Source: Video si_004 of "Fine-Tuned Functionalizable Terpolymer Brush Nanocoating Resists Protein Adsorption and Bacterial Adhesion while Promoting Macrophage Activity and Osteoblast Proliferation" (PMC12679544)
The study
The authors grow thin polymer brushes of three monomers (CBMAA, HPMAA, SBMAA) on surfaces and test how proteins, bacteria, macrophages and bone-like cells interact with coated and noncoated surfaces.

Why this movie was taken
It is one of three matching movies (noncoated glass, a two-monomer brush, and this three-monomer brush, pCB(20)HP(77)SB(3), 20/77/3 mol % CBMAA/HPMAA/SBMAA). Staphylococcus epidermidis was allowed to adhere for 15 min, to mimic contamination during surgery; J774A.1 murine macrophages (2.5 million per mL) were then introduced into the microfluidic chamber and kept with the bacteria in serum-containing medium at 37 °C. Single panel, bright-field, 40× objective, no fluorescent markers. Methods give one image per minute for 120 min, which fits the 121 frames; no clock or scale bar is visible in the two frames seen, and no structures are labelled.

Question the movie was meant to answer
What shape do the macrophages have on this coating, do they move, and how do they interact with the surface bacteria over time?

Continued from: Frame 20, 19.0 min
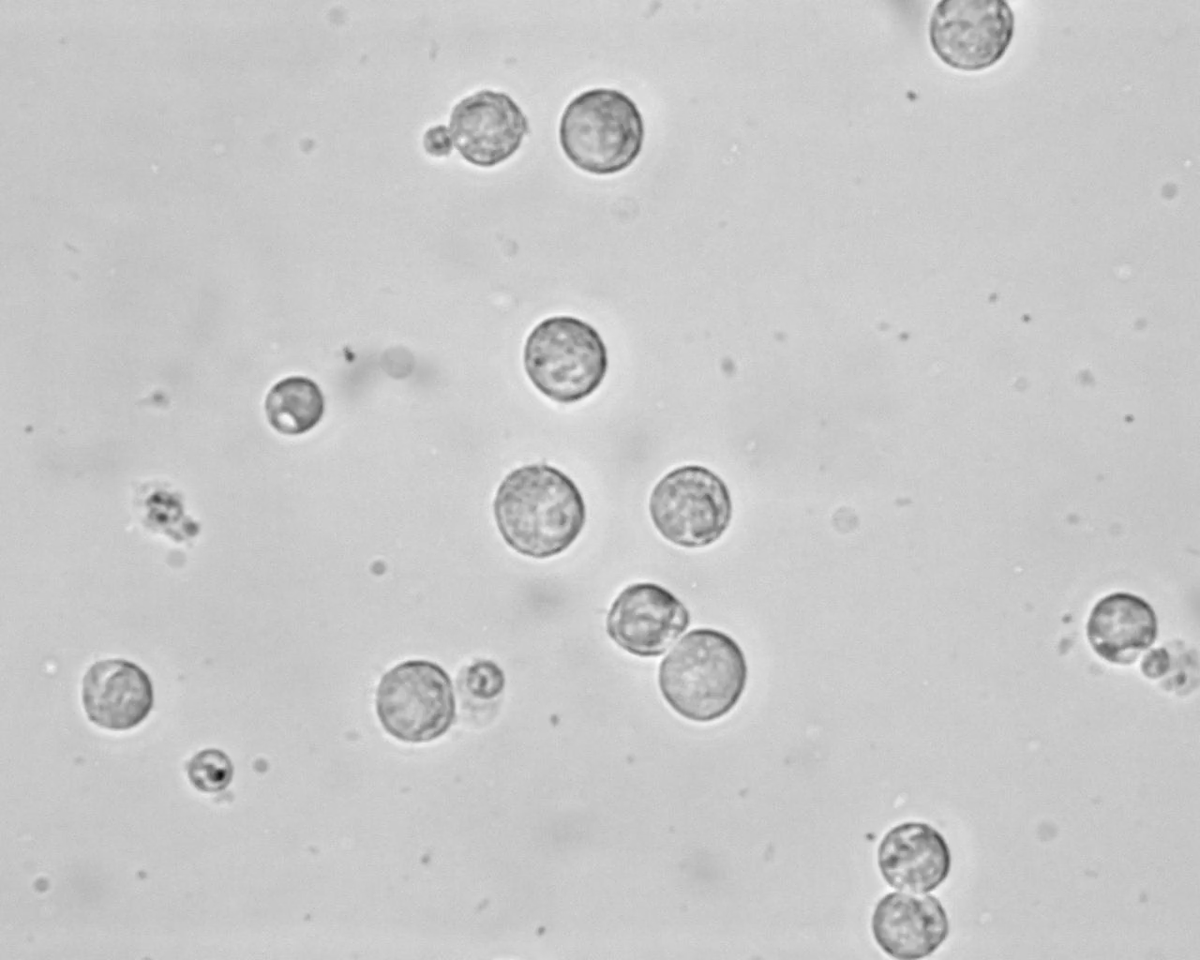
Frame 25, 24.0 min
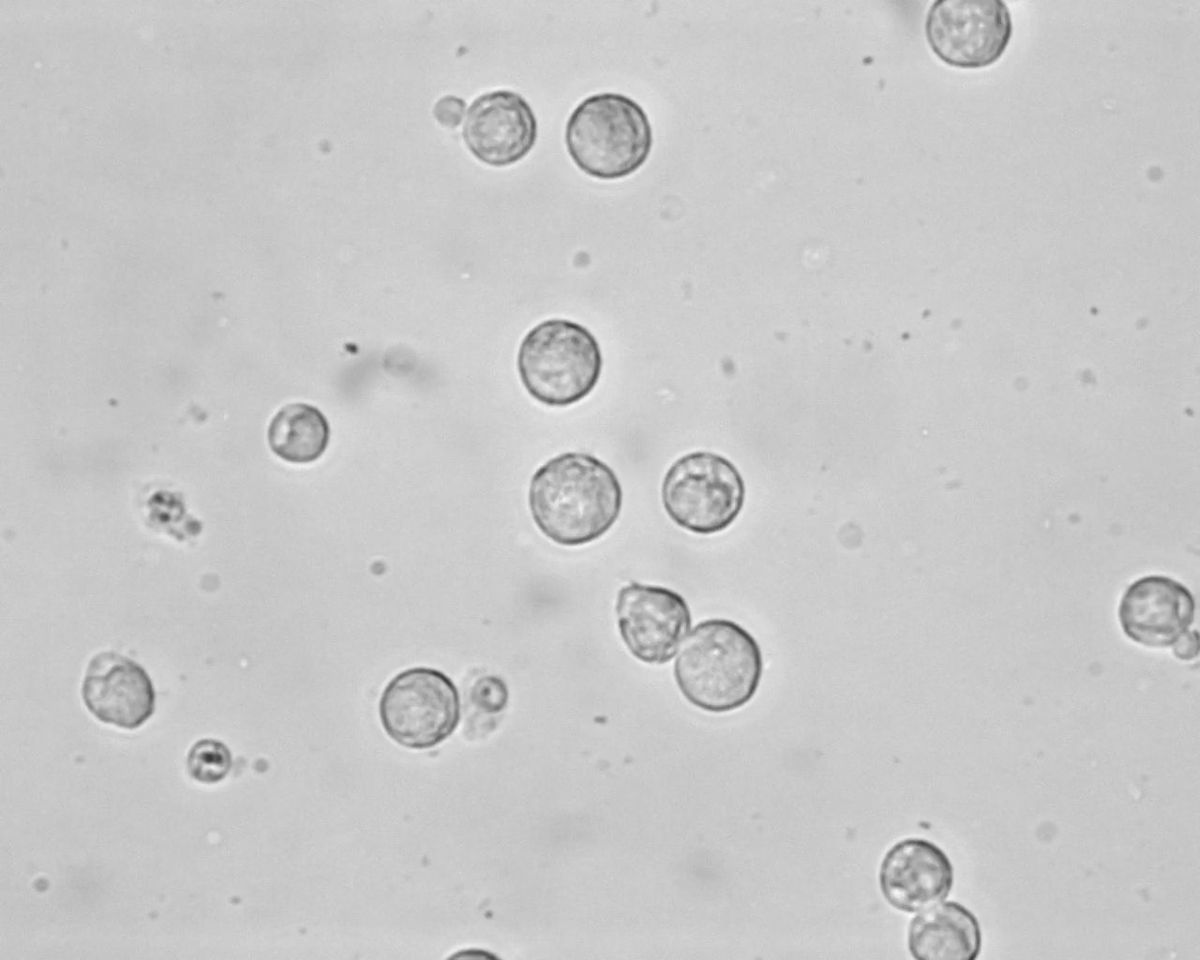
The macrophages continue to change shape without spreading, and by 24 minutes none has a lamella. In the central pair, the upper cell loses its bulge beside the partner and is nearly round at 21–23 min. By 24 min it has become angular, with a pointed corner facing away from the partner. The cell farthest to the left also becomes lobed by 24 min. The satellite-bearing macrophage, in contrast, loses its scalloped margin. Such asynchronous cycles probably reflect each cell's own actomyosin, with protrusions retracting because few integrin contacts stabilise them.

The lower pair first tips back slightly by 20 min, then swings about 45° by 24 min, continuing its earlier turn, while contact holds. Halting and uneven turning of two smooth, lamella-free cells fits passive rolling better than directed crawling. The rightmost macrophage shifts about half a diameter with its satellite still attached.

The lone cell above the central pair shows a pale crescent around a rounded inner body from 21 min, perhaps a vacuole, or its nucleus seen after rolling. A candidate coccus lies just off the lower pair's upper cell; no uptake is visible.

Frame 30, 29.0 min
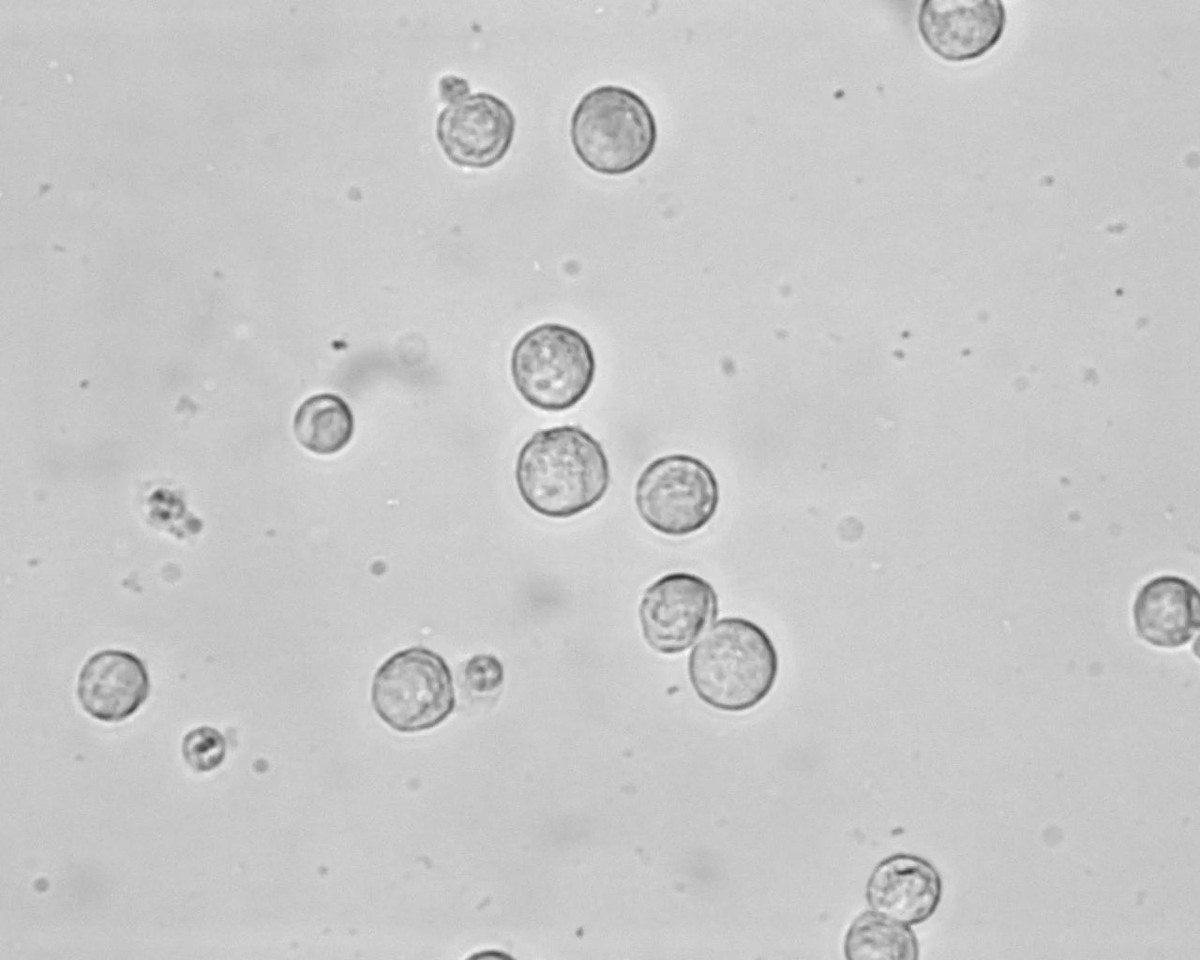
The macrophages keep cycling through short-lived protrusions without spreading at 29 minutes. In the central pair, the upper cell's corner varies in shape through 28 min, then largely withdraws by 29 min, leaving a more oval cell with a pale rim beside its partner. The far-left macrophage loses its lobe and is round by about 27 min, while one satellite-bearing cell becomes irregular again. Actomyosin probably still drives these cycles, but no protrusion matures into a lamella.

Between 28 and 29 min the macrophage and its granular remnant move together by about a quarter of a diameter, and the macrophage gains a blunt corner facing the remnant. This could be early probing of a dying cell, but no cup surrounds it.

Weak anchorage persists: the lower pair reverses and swings back by almost 60° intact, which fits rocking by fluid movement better than directed crawling, and two lone macrophages come close without clearly touching. A loose candidate coccus ends near the central pair's smooth partner; others stay fixed, and no uptake is visible.

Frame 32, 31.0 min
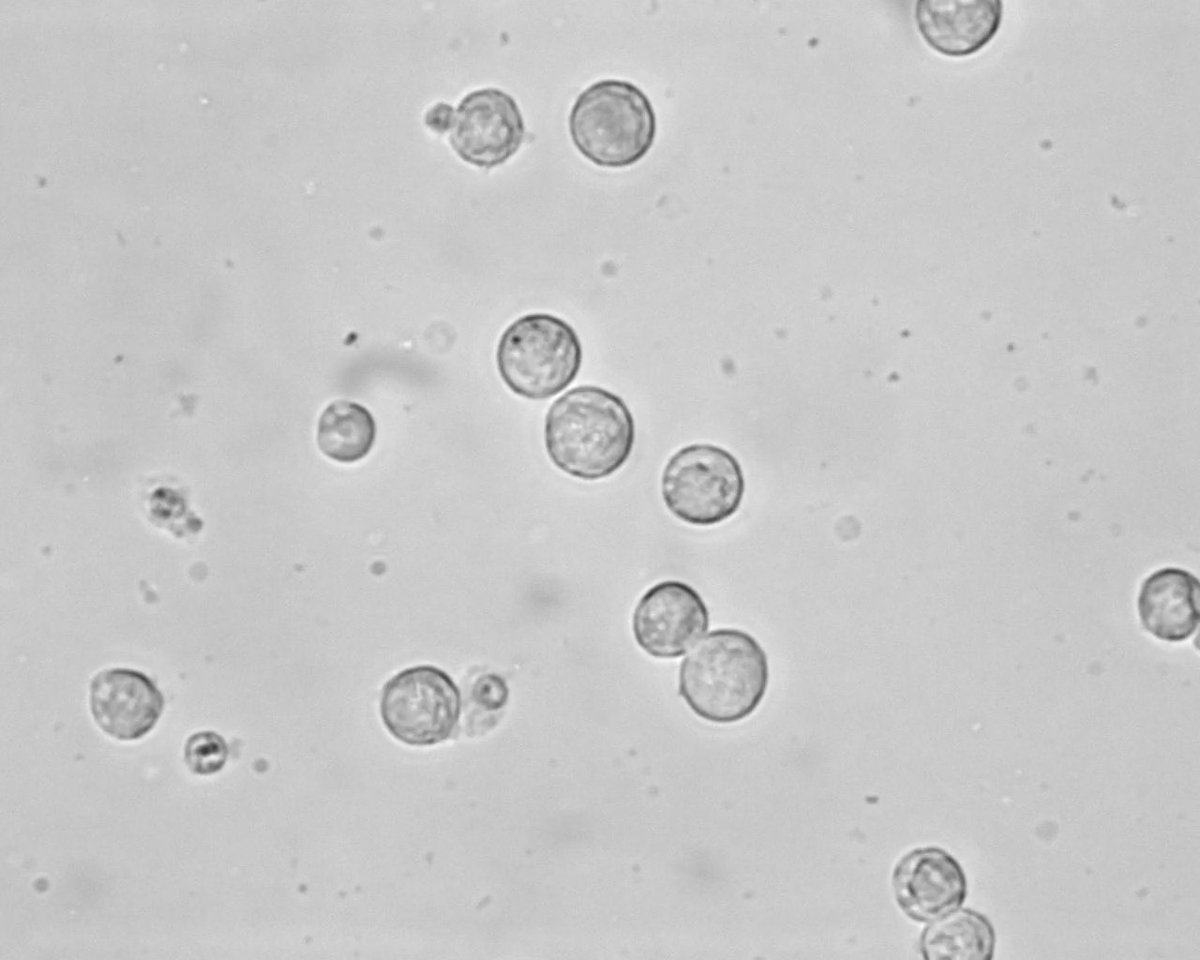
The macrophages are still gaining neighbours rather than grip. Of the two lone cells that had come close, the lower shifts about half a diameter by 31 min, closing most of the gap until the margins meet or nearly meet. Neither forms a leading edge, so loose drift probably brought them together; whether they adhere will show if they stay paired. The lower pair reverses again, swinging about 65° after 30 min without separating, and the upper satellite rolls around its host.

In the central pair, the upper cell loses its pale rim and rounds up, as transient cortical protrusions have done before. Beside the other macrophage, pale membranous material becomes more evident around the remnant, fitting a disintegrating cell, but no cup encloses it.

By 31 min a dark point lies at the central smooth partner's margin. It is probably the nearby candidate coccus, met partly through the cell's own shift, though a tiny projection is possible. A dark granule in the upper lone cell may be an organelle brought into view by rolling, since a similar one showed briefly from about 19 min; no uptake was seen.

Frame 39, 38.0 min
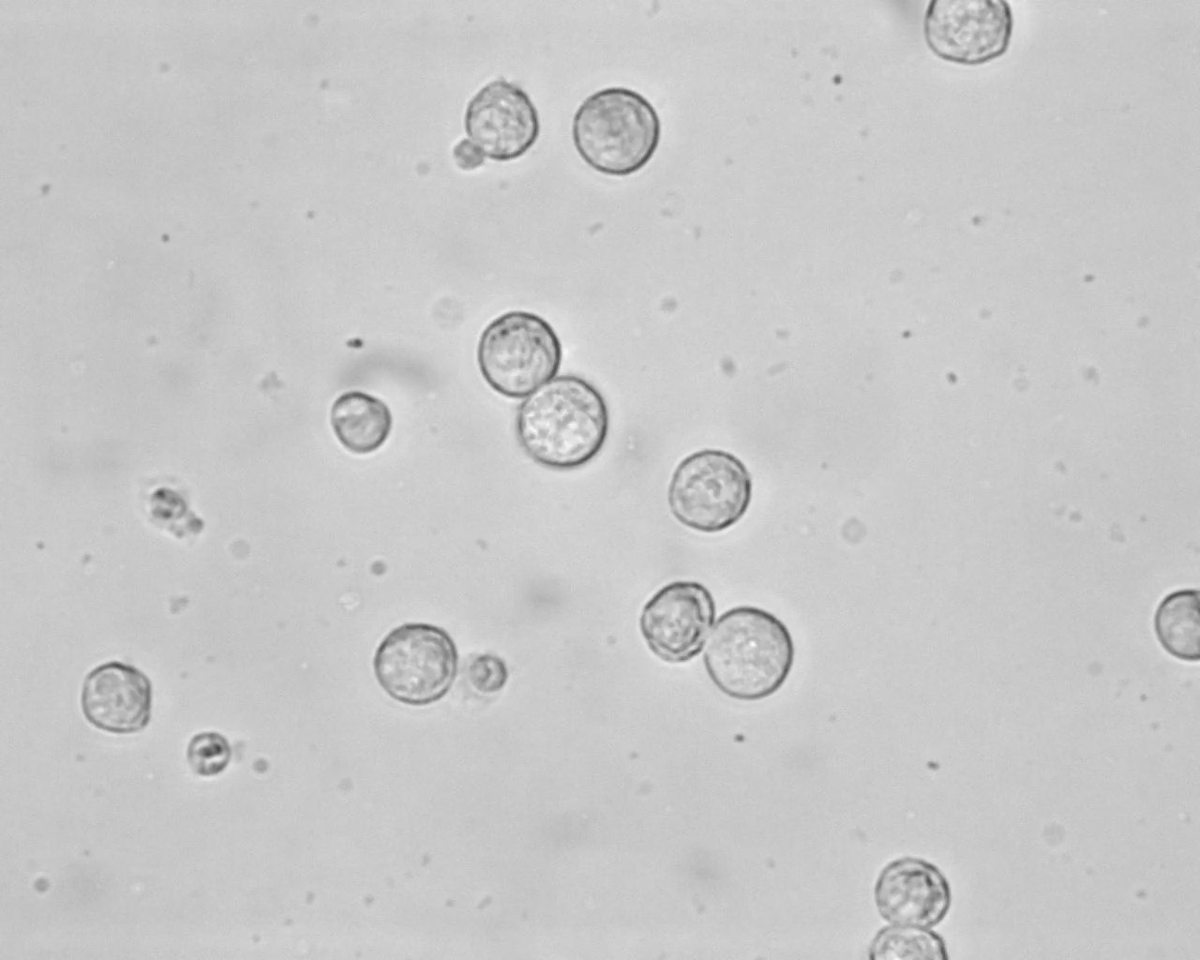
The macrophages still adhere more readily to each other than to the brush, and the two lone cells that met at 31 min now appear bound. The lower one rolls about 30° around its neighbour by 32 min, then swings back between 34 and 36 min, with their margins touching throughout. Neither spreads, so flow or cortical pushing probably turns a pair with little surface grip. Another macrophage similarly shifts about half a diameter, mostly after 34 min, staying at a nearly constant distance from its granular remnant, which supports a tether; no cup forms.

Cortical activity flares again. The central pair's upper cell grows a corner toward its partner at 33 min, then stays lobed with a pale rim. The far-left cell draws out pointed processes at 35 min, its most irregular shape so far, and has pulled them in by 37 min; actin can still push this cell's edge out, but nothing holds it there.

The dark point at the smooth partner's margin is gone by 32 min, and a similar particle lies nearby, suggesting failed capture. The dark granule travels with its macrophage to at least 37 min, fitting an organelle or attached particle, but its entry was never seen.

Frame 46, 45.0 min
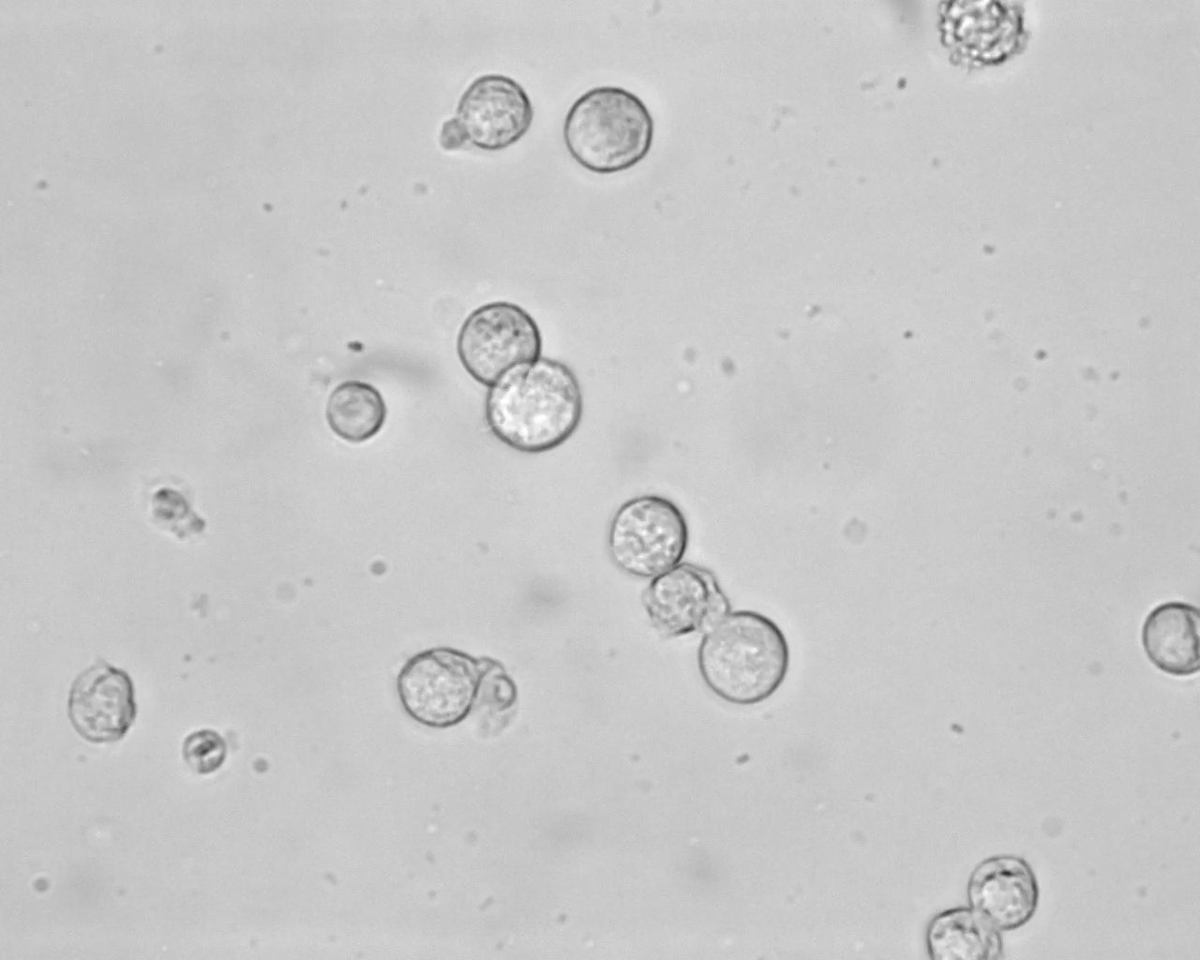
Some macrophages now extend membrane toward neighbouring cells, still without gaining the brush. The one tethered to the granular remnant puts out a thin, pale spur on the facing side by 43 min, and by 45 min this arches over the remnant. It is the first candidate for an efferocytic cup, probably actin-driven, but the remnant's own ghost membrane beside it could account for part of it, and engulfment is not complete.

The central pair gains a third member. The lone cell approaches by 40 min, is touching by 42 min and stays as the trio swings. The middle cell then pushes out pale folds, largest beside its smooth partner, without spreading.

The uppermost macrophage passes from lobed at 42 min to covered in small blebs by 44–45 min. Such whole-surface blebbing suggests apoptosis or injury, though it can reverse. The lower-right pair shifts about a diameter while turning, still weakly anchored. No bacterial uptake is visible.

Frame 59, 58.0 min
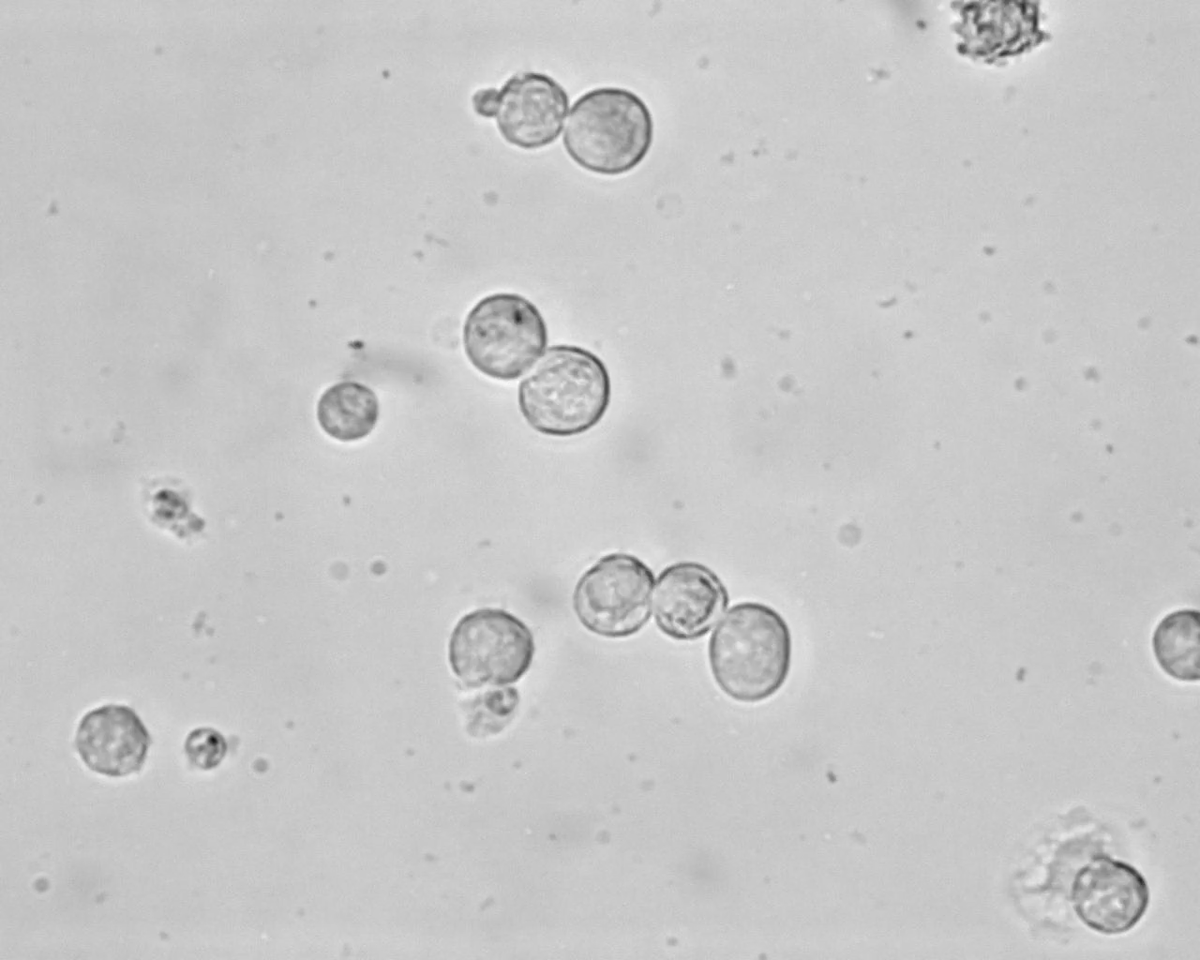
One macrophage in the lower-right pair has spread, the first clear exception to the round shape. By 52 min it is smaller and darker than its partner; at 53 min its sharp margin opens, and by 54–56 min a thin, pale, vacuole-spotted sheet some 25–35 µm across surrounds a rounded body, probably the nuclear region, in a cell that had been about 17 µm wide. A lysed ghost could look similar, but round macrophages on noncoated glass in the matching movie open into the same pale sheet within a minute or two, and one then crawls. Actin-driven lamellar spreading is therefore likelier, perhaps where the brush lets adhesive protein or debris collect. Its partner stays round beside it.

The uppermost macrophage remains blebbed and becomes dark and ragged, making recovery less likely.

The candidate efferocytic cup did not mature: the arched membrane is gone by 46 min, and the remnant stays attached outside its macrophage.

The satellite-bearing macrophage meets its neighbour between 54 and 58 min. In the trio, the middle cell projects irregularly at 52 min, then rounds up; the chain swings sharply after 56 min without separating. Dark granules reappear in one macrophage, but no bacterial uptake is visible.

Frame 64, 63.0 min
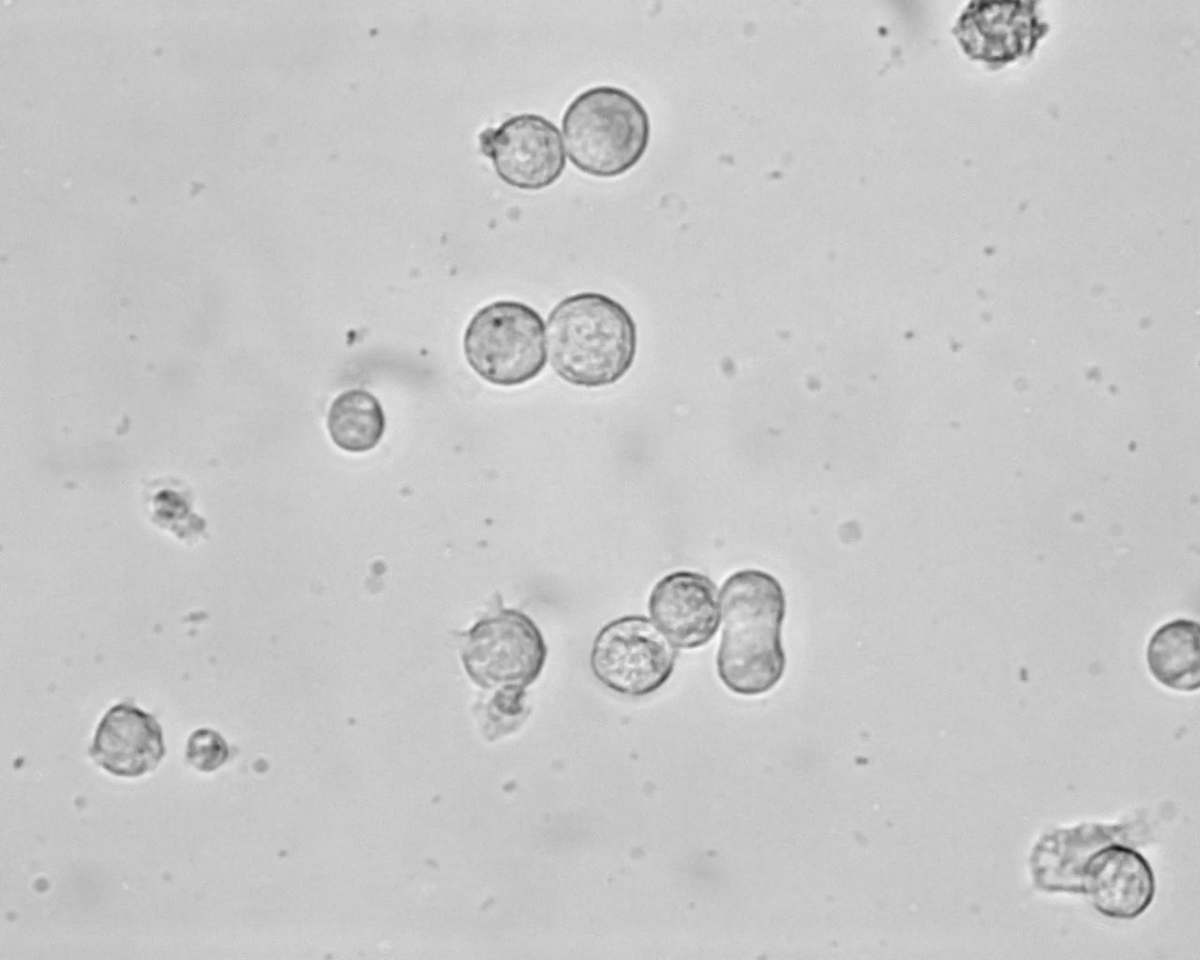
The smooth macrophage at the end of the trio appears to be dividing, so this brush leaves at least some cells healthy enough to proliferate. Already oval at 58 min, it lengthens steadily through 61 min, then narrows at its middle from about 61–62 min into a clear peanut shape by 63 min. This order fits anaphase elongation followed by an actomyosin ring drawing in a cleavage furrow, although chromosomes are not visible and the daughters have not separated. Mitotic rounding may therefore explain some of this cell's recent smoothness, rather than the coating alone.

The remnant-bearing macrophage extends a pale point away from the remnant at 62 min and several spikes by 63 min, probably actin-driven probing without traction. The spread macrophage draws its sheet into a compact, sharper-edged body against its partner by 62–63 min, as a living cell does when it retracts a lamella; a ruptured ghost would not be expected to regain such an edge.

The satellite-bearing and granule-bearing pairs pivot intact, mostly after 62 min. No bacterial uptake is visible.

